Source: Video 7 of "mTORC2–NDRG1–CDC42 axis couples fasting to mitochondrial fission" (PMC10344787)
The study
The authors ask how fasting and lipid supply affect nutrient signalling through mTORC2 and the behaviour of mitochondria, using mouse liver and cultured cells. One protein they follow is NDRG1, a known target of the mTORC2–SGK1 pathway.

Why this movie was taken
It is one of a pair showing NDRG1 together with the endoplasmic reticulum (ER); the other uses an NDRG1 mutant (Ser336Ala) that cannot be phosphorylated at serine 336. Here NIH3T3 mouse fibroblasts express normal (wild-type, WT) NDRG1 fused to mCherry (red). ER-Tracker Green (green) stains the ER. Cells were kept in serum-free medium with the dye for 30 min, washed, then imaged live. Single panel, both channels merged; single confocal planes, ×63 objective. The methods give one frame per 27 s for two-channel imaging, over 10 min; this file has 18 frames, with no printed clock or scale bar. A white box marks a region whose position differs between the first and last frames; its meaning is not labelled, but the related figure has magnified insets.

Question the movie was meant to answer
Where is wild-type NDRG1 relative to the ER in a living cell, and does this change over time?

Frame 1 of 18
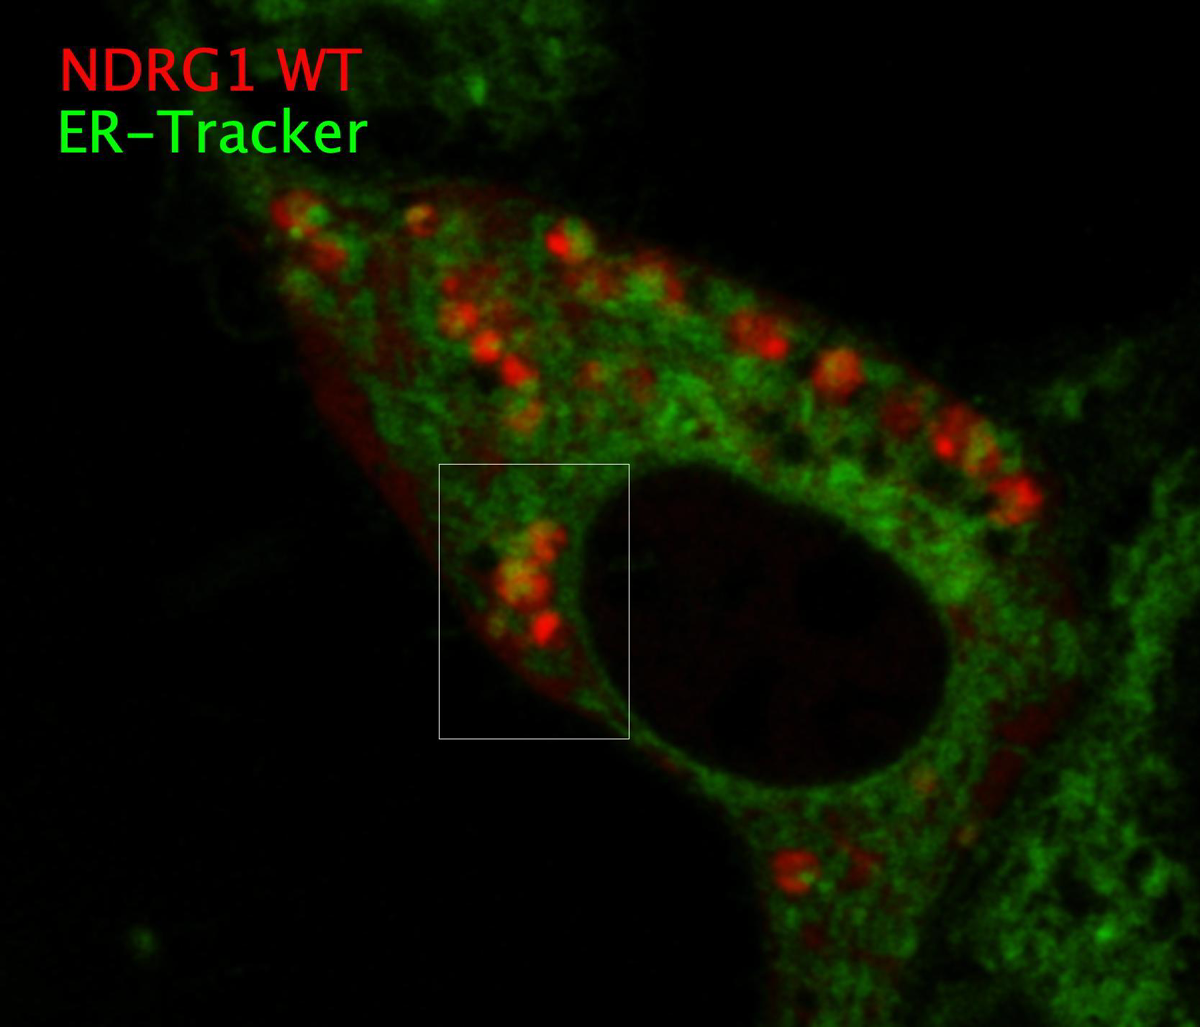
This NIH3T3 fibroblast carries wild-type NDRG1-mCherry, a protein without its own membrane-spanning segment whose phosphorylation by SGK1 lies downstream of mTORC2. The ER, a continuous membrane network that includes the nuclear envelope, makes lipids and proteins and forms close contacts with mitochondria and endosomes. The movie asks whether NDRG1, with serine 336 available for phosphorylation, stays beside the ER or moves relative to it; phosphorylation itself is not reported here.

At the start, NDRG1 is concentrated in discrete, rounded bodies, many in clusters: a row beneath one cell edge, a chain in the tapering end and a group beside the nucleus. A weaker pool occupies peripheral cytoplasm where ER is sparse, and the nucleus is nearly empty of it. ER-Tracker marks a dense meshwork around the nucleus and a thin nuclear rim. Neighbouring cells have ER but no evident NDRG1-mCherry, so they probably do not express the construct.

The bodies sit within or against the ER mesh, and several contain both signals in patches, suggesting close apposition or enclosed ER-Tracker-positive material. They could be endosomes or lysosomes, where mCherry survives well, or overexpression-driven assemblies. Light microscopy cannot establish membrane contact, and one frame cannot show whether these associations last.

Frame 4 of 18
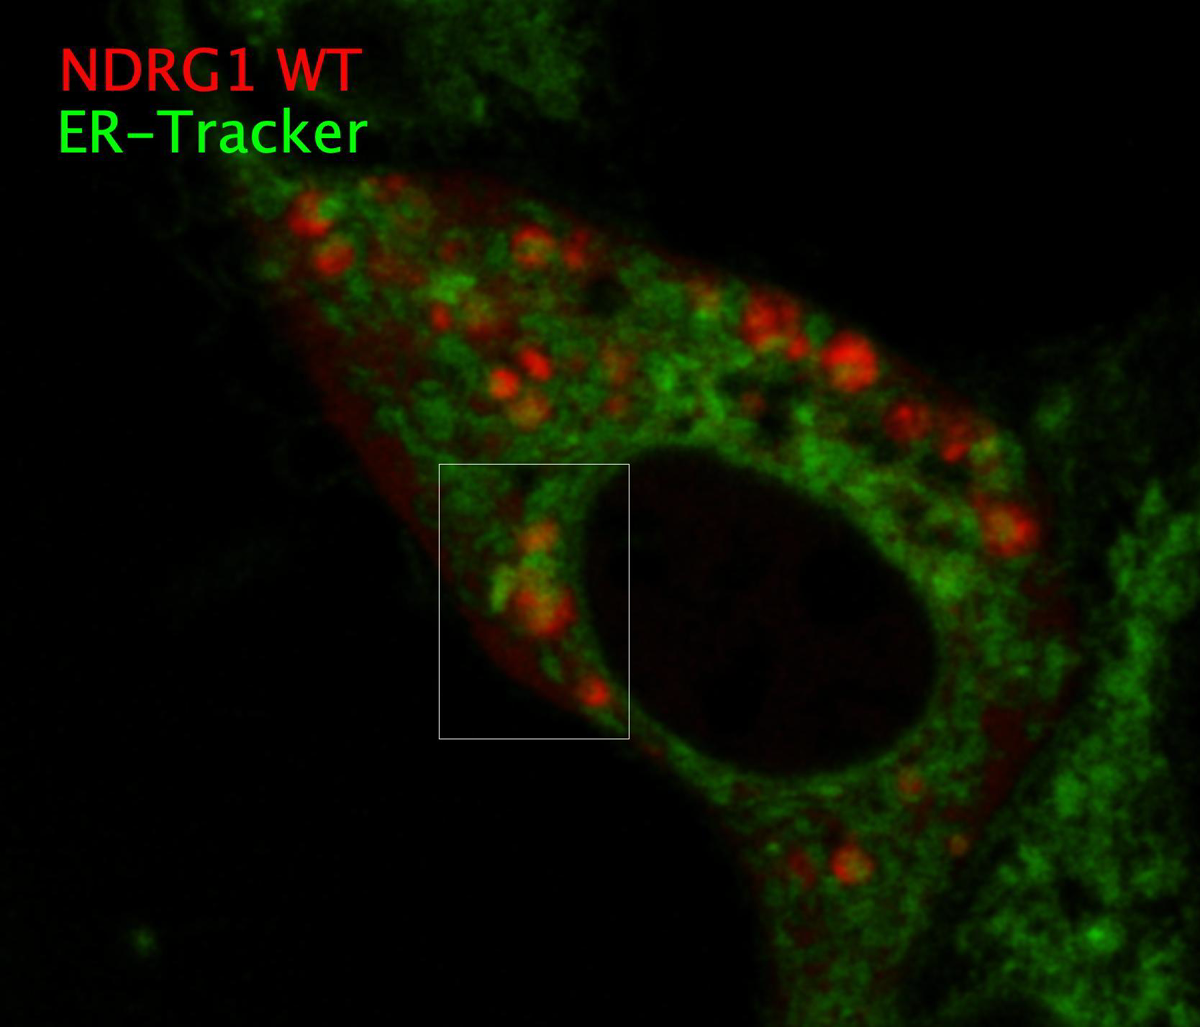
NDRG1-positive bodies behave as separate, mobile compartments that shift within the ER over about 80 s, while the ER keeps its overall layout. Beside the nucleus, one small body leaves its cluster and advances in the same direction at each time point, along the narrow strip of cytoplasm between nucleus and cell edge. The large body next to it shifts the same way, by a little over half its own diameter and less than half as far, while the upper body stays nearly in place. The nuclear edge draws back the other way, widening the strip, so whole-cell drift cannot explain this. Intermittent motor transport probably does, perhaps helped by the extra room, though 27 s sampling hides individual runs.

NDRG1 fills this small body unevenly, at times as a bright crescent, which fits a compartment with internal domains better than a uniform aggregate. Next to the remaining cluster, compact ER-Tracker-rich material becomes more prominent and stays closely apposed. Its source is unclear.

The row beneath the opposite cell edge largely persists, whereas the chain in the tapering end rearranges. ER texture there looks coarser, but a slight focal shift could contribute. Proximity to the ER is thus maintained as individual bodies change neighbours, without showing stable tethering.

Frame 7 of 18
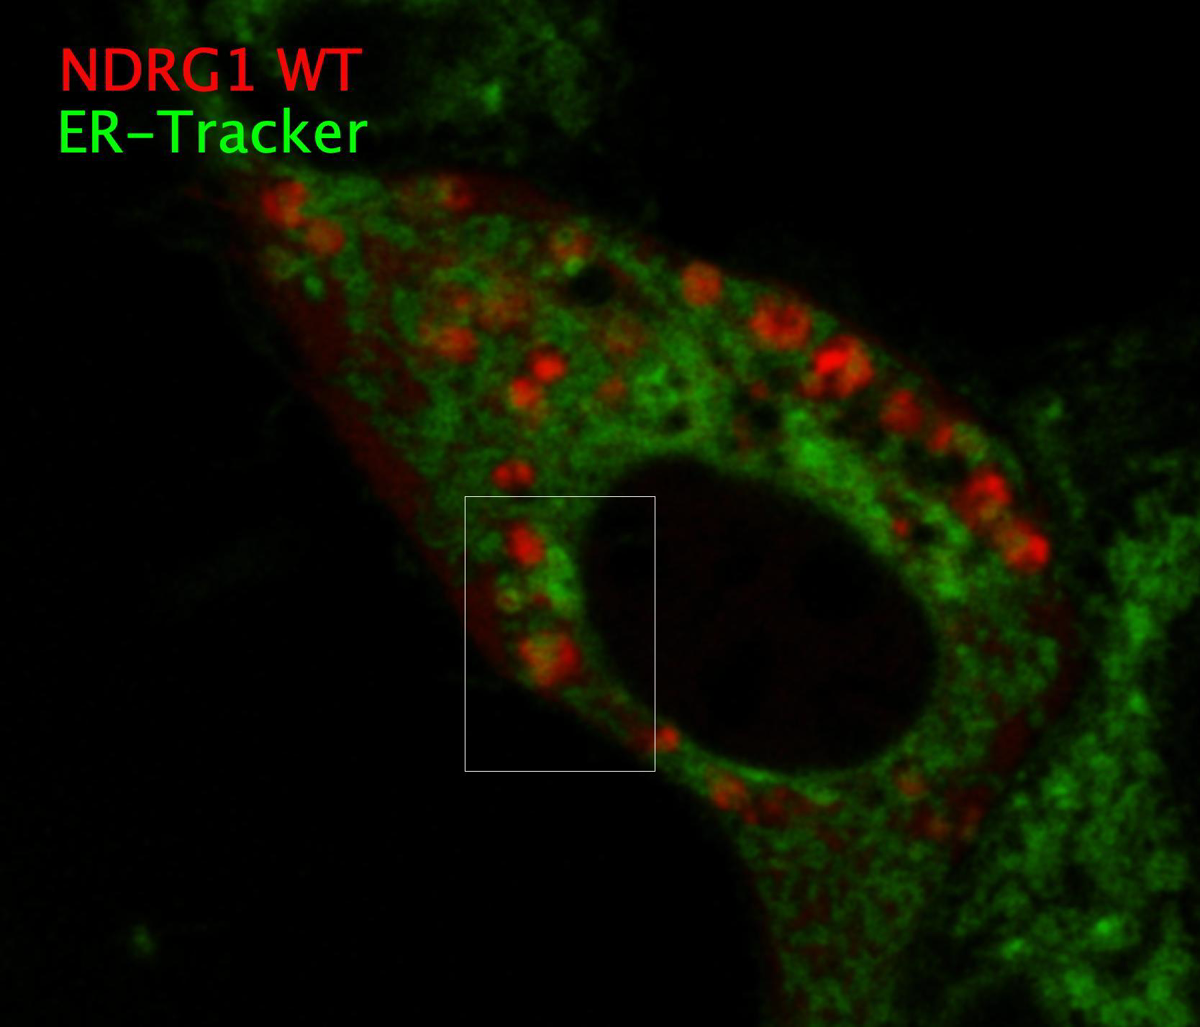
The NDRG1-positive bodies by the nucleus now separate, so their associations with one another and with ER-rich material last only for minutes or less. The large body makes most of its shift in a single 27 s step and then pauses. It follows the smaller body, which keeps creeping along the strip between nucleus and cell edge. Such stop-and-go movement probably reflects motor transport.

The compact ER-Tracker-rich material stays behind with the upper body, which weakens any idea that it is firmly tethered to the large one. The large body keeps ER-Tracker-positive patches as it moves, suggesting that it carries some of this material or is wrapped by it. Across the cell, however, ER-Tracker within the NDRG1 bodies falls by about a quarter while the ER outside them stays equally bright. The bodies are therefore losing enclosed dye or apposed ER, or others are entering the plane; whole-field bleaching would have dimmed the ER too. A small ER-Tracker ring also becomes distinct nearby, perhaps a vesicle, since the dye is not perfectly ER-specific.

A doublet appears above this group, possibly from the trio farther up, and one body at the far end of the edge row becomes two. Fission, unstacking or arrival from another focal plane could explain that.

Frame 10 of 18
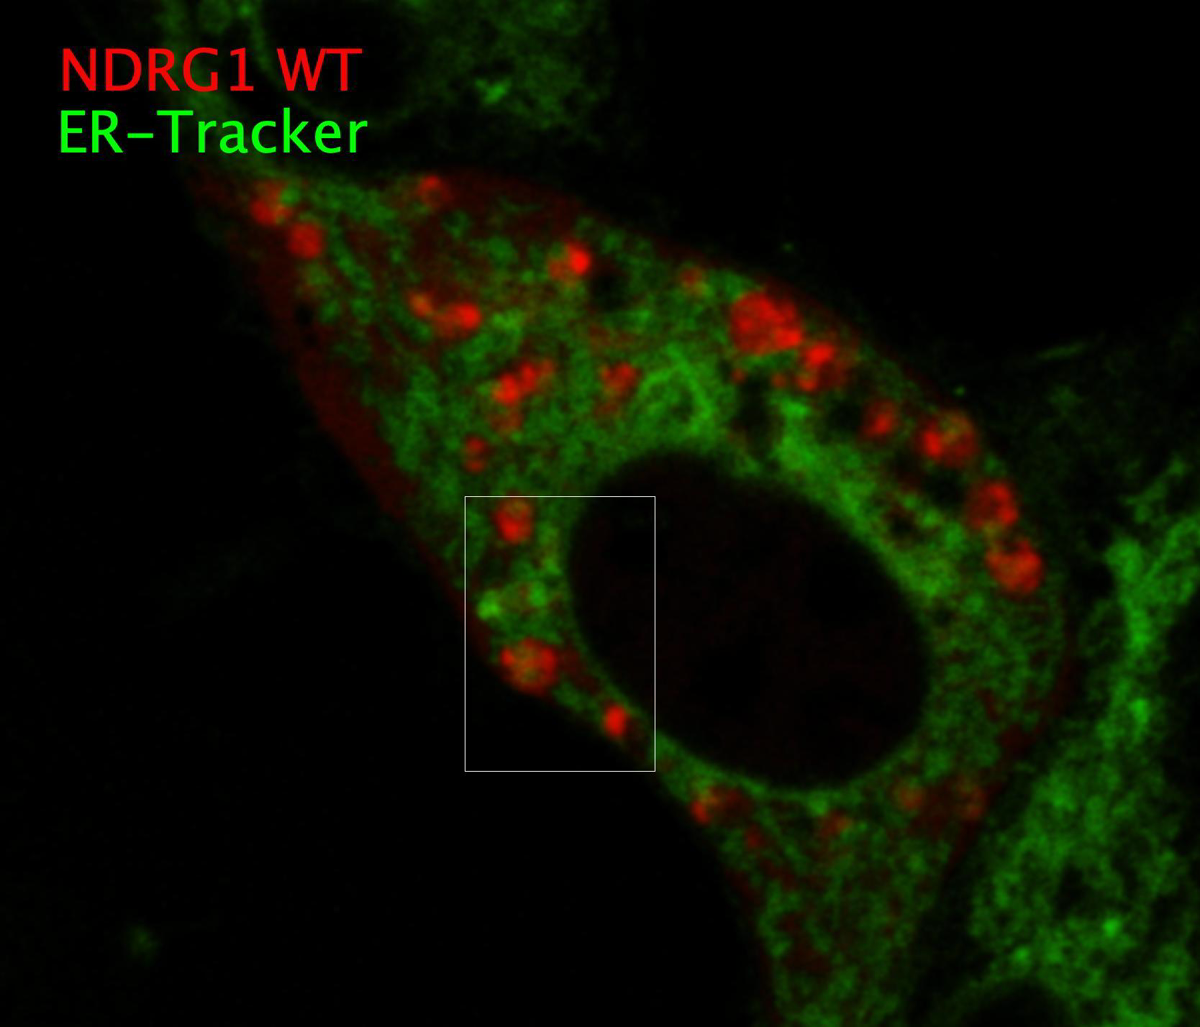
The NDRG1 bodies move in both directions and trade neighbours, as expected of vesicular compartments carried by opposing motors. The small body in the strip between nucleus and cell edge reverses: in the first 27 s step it goes back toward the large body and closes about a quarter of the gap between them. It then pauses. In the last step both bodies shift together by a similar amount, so their spacing does not change while the nuclear edge beside them barely moves; flow of the local cytoplasm or shared transport could carry the pair. Over the whole interval the lower nuclear edge advances outward, opposite to the small body's return, so cell drift does not explain the reversal.

The upper body moves away, widening the gap. The ER-Tracker-rich material left between them breaks into smaller pieces, one now near the cell edge, while the large body's ER-Tracker patches weaken. Lasting wrapping by ER therefore looks less likely, though the focal plane may have changed.

In the edge row, two large bodies come to abut between the last two time points, one gaining a bright NDRG1 bulge as its neighbour looks smaller and more fragmented. Docking, exchange or fusion could explain it; a single plane cannot distinguish these.

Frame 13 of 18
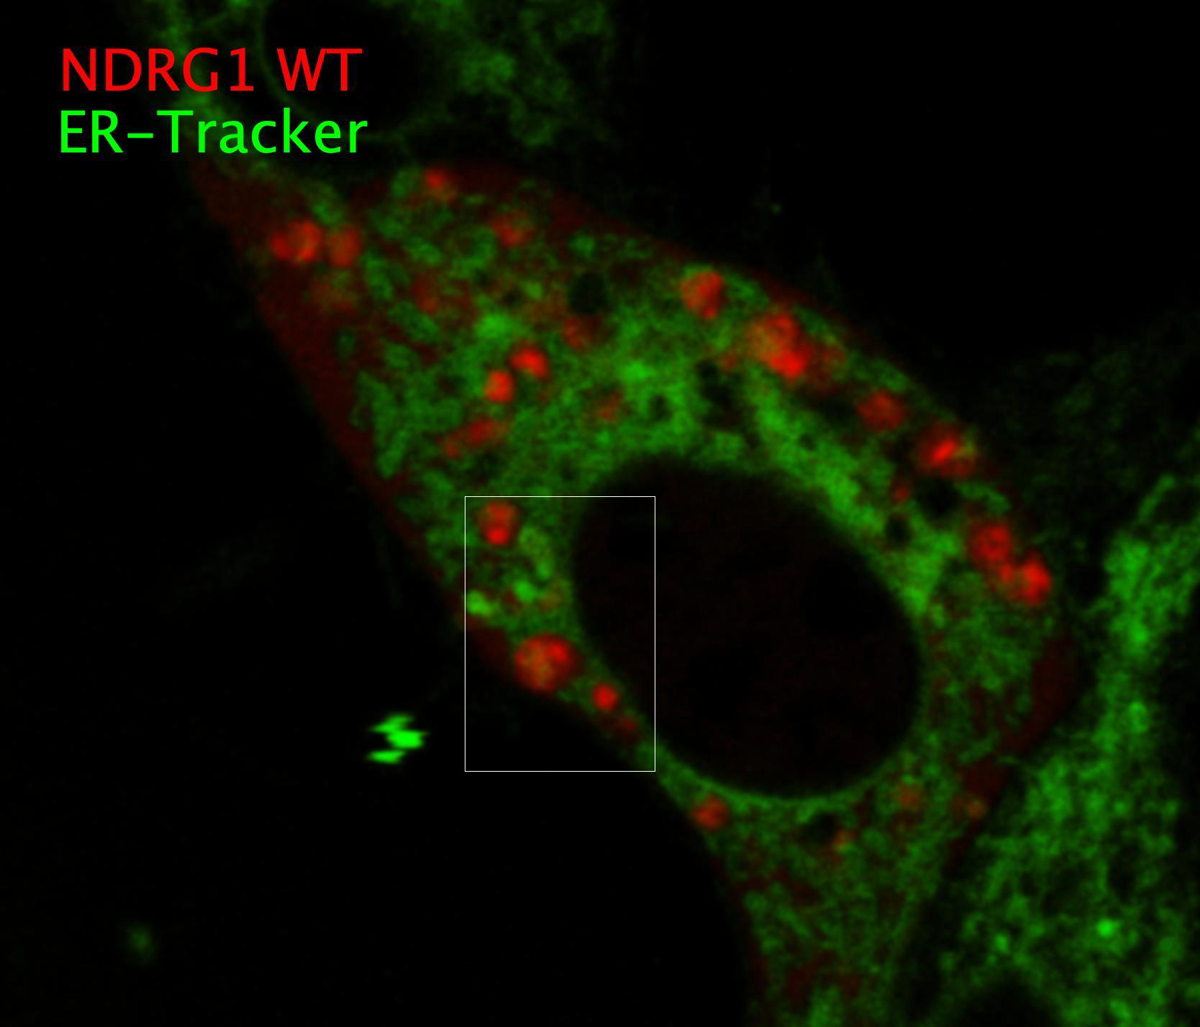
NDRG1 bodies keep meeting, with different outcomes. In the edge row, the two large bodies that had come to abut now form one compact, lobed mass, while the remainder of the second fades to a dim patch beside it. Total NDRG1 signal in the plane falls rather than being conserved, so fusion or exchange is possible, but one body sliding out of focus is too. At the far end of the row, two bodies draw together until they look like one compact mass, then show separate bodies again by the last time point. There, transient docking fits better than completed fusion, though overlap in depth could look the same.

In the strip beside the nucleus, a fainter speck appears between the small body and the large one. In the next 27 s the inner spot is the bright one and the outer the faint one. The small body may have moved back, or the two may simply have changed focus, so its track is now uncertain.

The large body carries a bright NDRG1 crescent around a small ER-Tracker patch, but its ER-Tracker signal goes on falling while its NDRG1 does not. Enclosed dye or overlapping ER is still being lost from it. ER-rich fragments persist above it.

In the tapering end, ER is in coarse, short segments and the outermost NDRG1 bodies begin to move inward, leaving a broader zone of diffuse NDRG1 with little ER behind them. Several bodies dim as others brighten, probably partly from a focal shift.

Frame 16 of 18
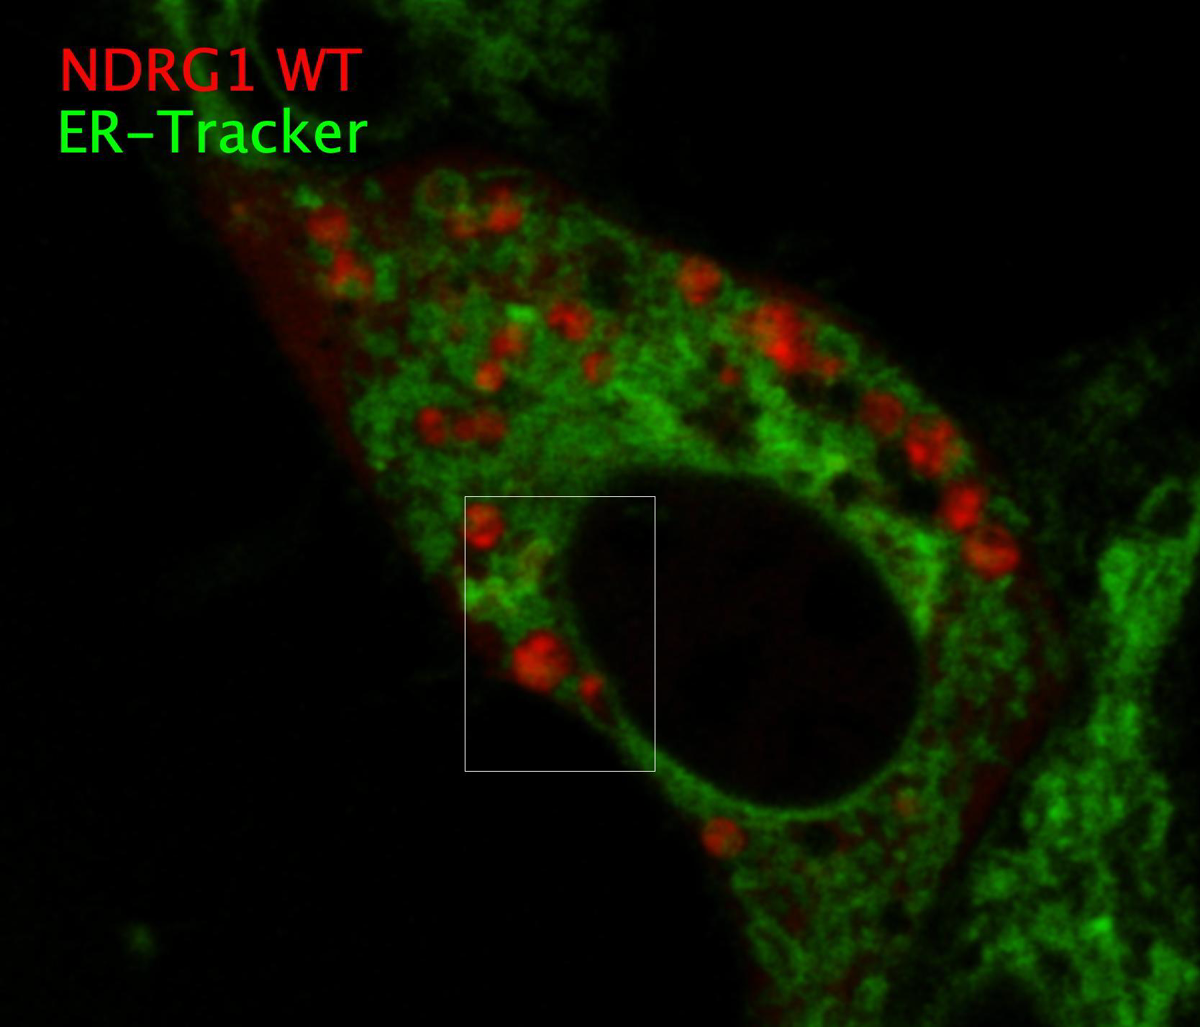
The NDRG1 bodies keep re-forming small groups, now mostly by approach. In the strip beside the nucleus, the small body closes on the large one over the first two steps, then lies close beside it, still divided from it by a thin band of ER. The upper body shifts toward the cell edge. At the far end of the edge row, the two-lobed pair separates into two adjacent bodies that move closer to their neighbour, against the slight drift of the nucleus; for this pair, docking without lasting fusion fits, as does motor transport. The other edge-row pair stays a single compact body.

Between the upper and large bodies, ER-rich fragments reorganise into a more continuous patch. An elongated, ring-like structure with weak NDRG1 persists there. The large body's own ER-Tracker signal keeps dropping.

In the tapering end, the outermost NDRG1 bodies and the ER beside them withdraw from the tip, where diffuse NDRG1 remains. An ER-Tracker ring about as wide as a large NDRG1 body appears near where such a body lay, encloses faint NDRG1 and remains for three time points. It could be a dye-positive vesicle or curved ER entering the focal plane; conversion of the body is not shown. NDRG1 bodies thus stay among the ER, but their particular partners change.

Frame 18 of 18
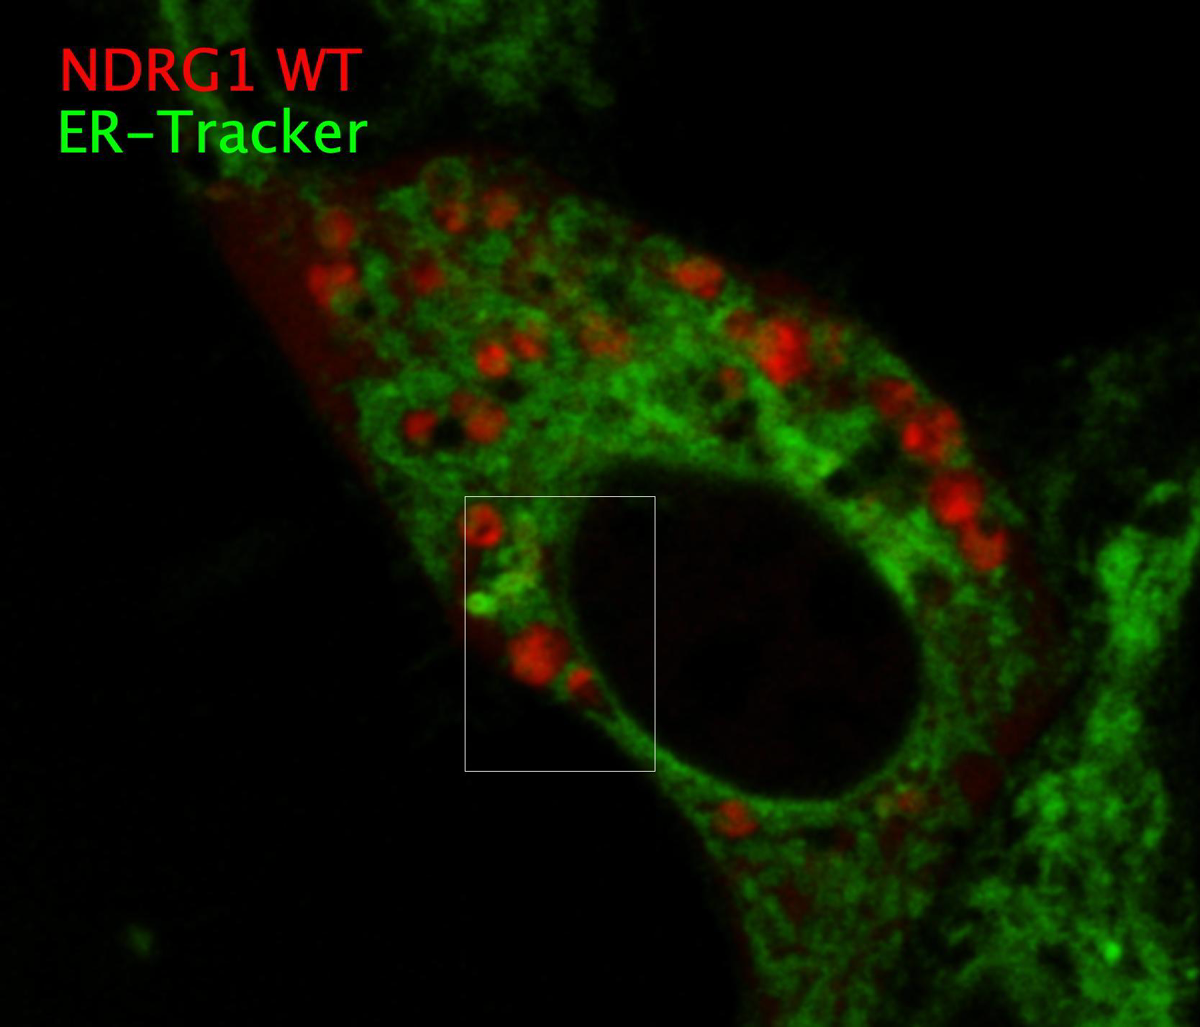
The NDRG1 bodies end the movie as separate compartments among the ER. In the strip beside the nucleus, the small body draws nearest the large one at the next-to-last time point, when their signals almost join. By the last the gap has reopened slightly and an ER strand lies between them. They have stayed close for more than a minute without merging, but close contact is seen at only one time point. The upper body now looks most clearly like a ring of NDRG1 around a dark centre, which favours a membrane-bound compartment, probably an endosome or lysosome, over a solid aggregate. The ER-rich patch below it becomes more compact, with a bright ring near the cell edge.

Below the nucleus, another body moves closer to the nuclear envelope, by more than the nucleus drifts. In the tapering end, one of two neighbouring bodies is replaced by a faint patch, while another appears; focus may contribute. The ER-Tracker ring there persists, and the tip keeps diffuse NDRG1 with little ER.

Over about eight minutes, wild-type NDRG1 bodies keep their ER neighbourhood while individual contacts change. ER-Tracker within them is now about a third lower than at the start although the ER outside is brighter, so overlap has decreased. Direct tethering, and any role for serine 336, cannot be judged from this movie alone.

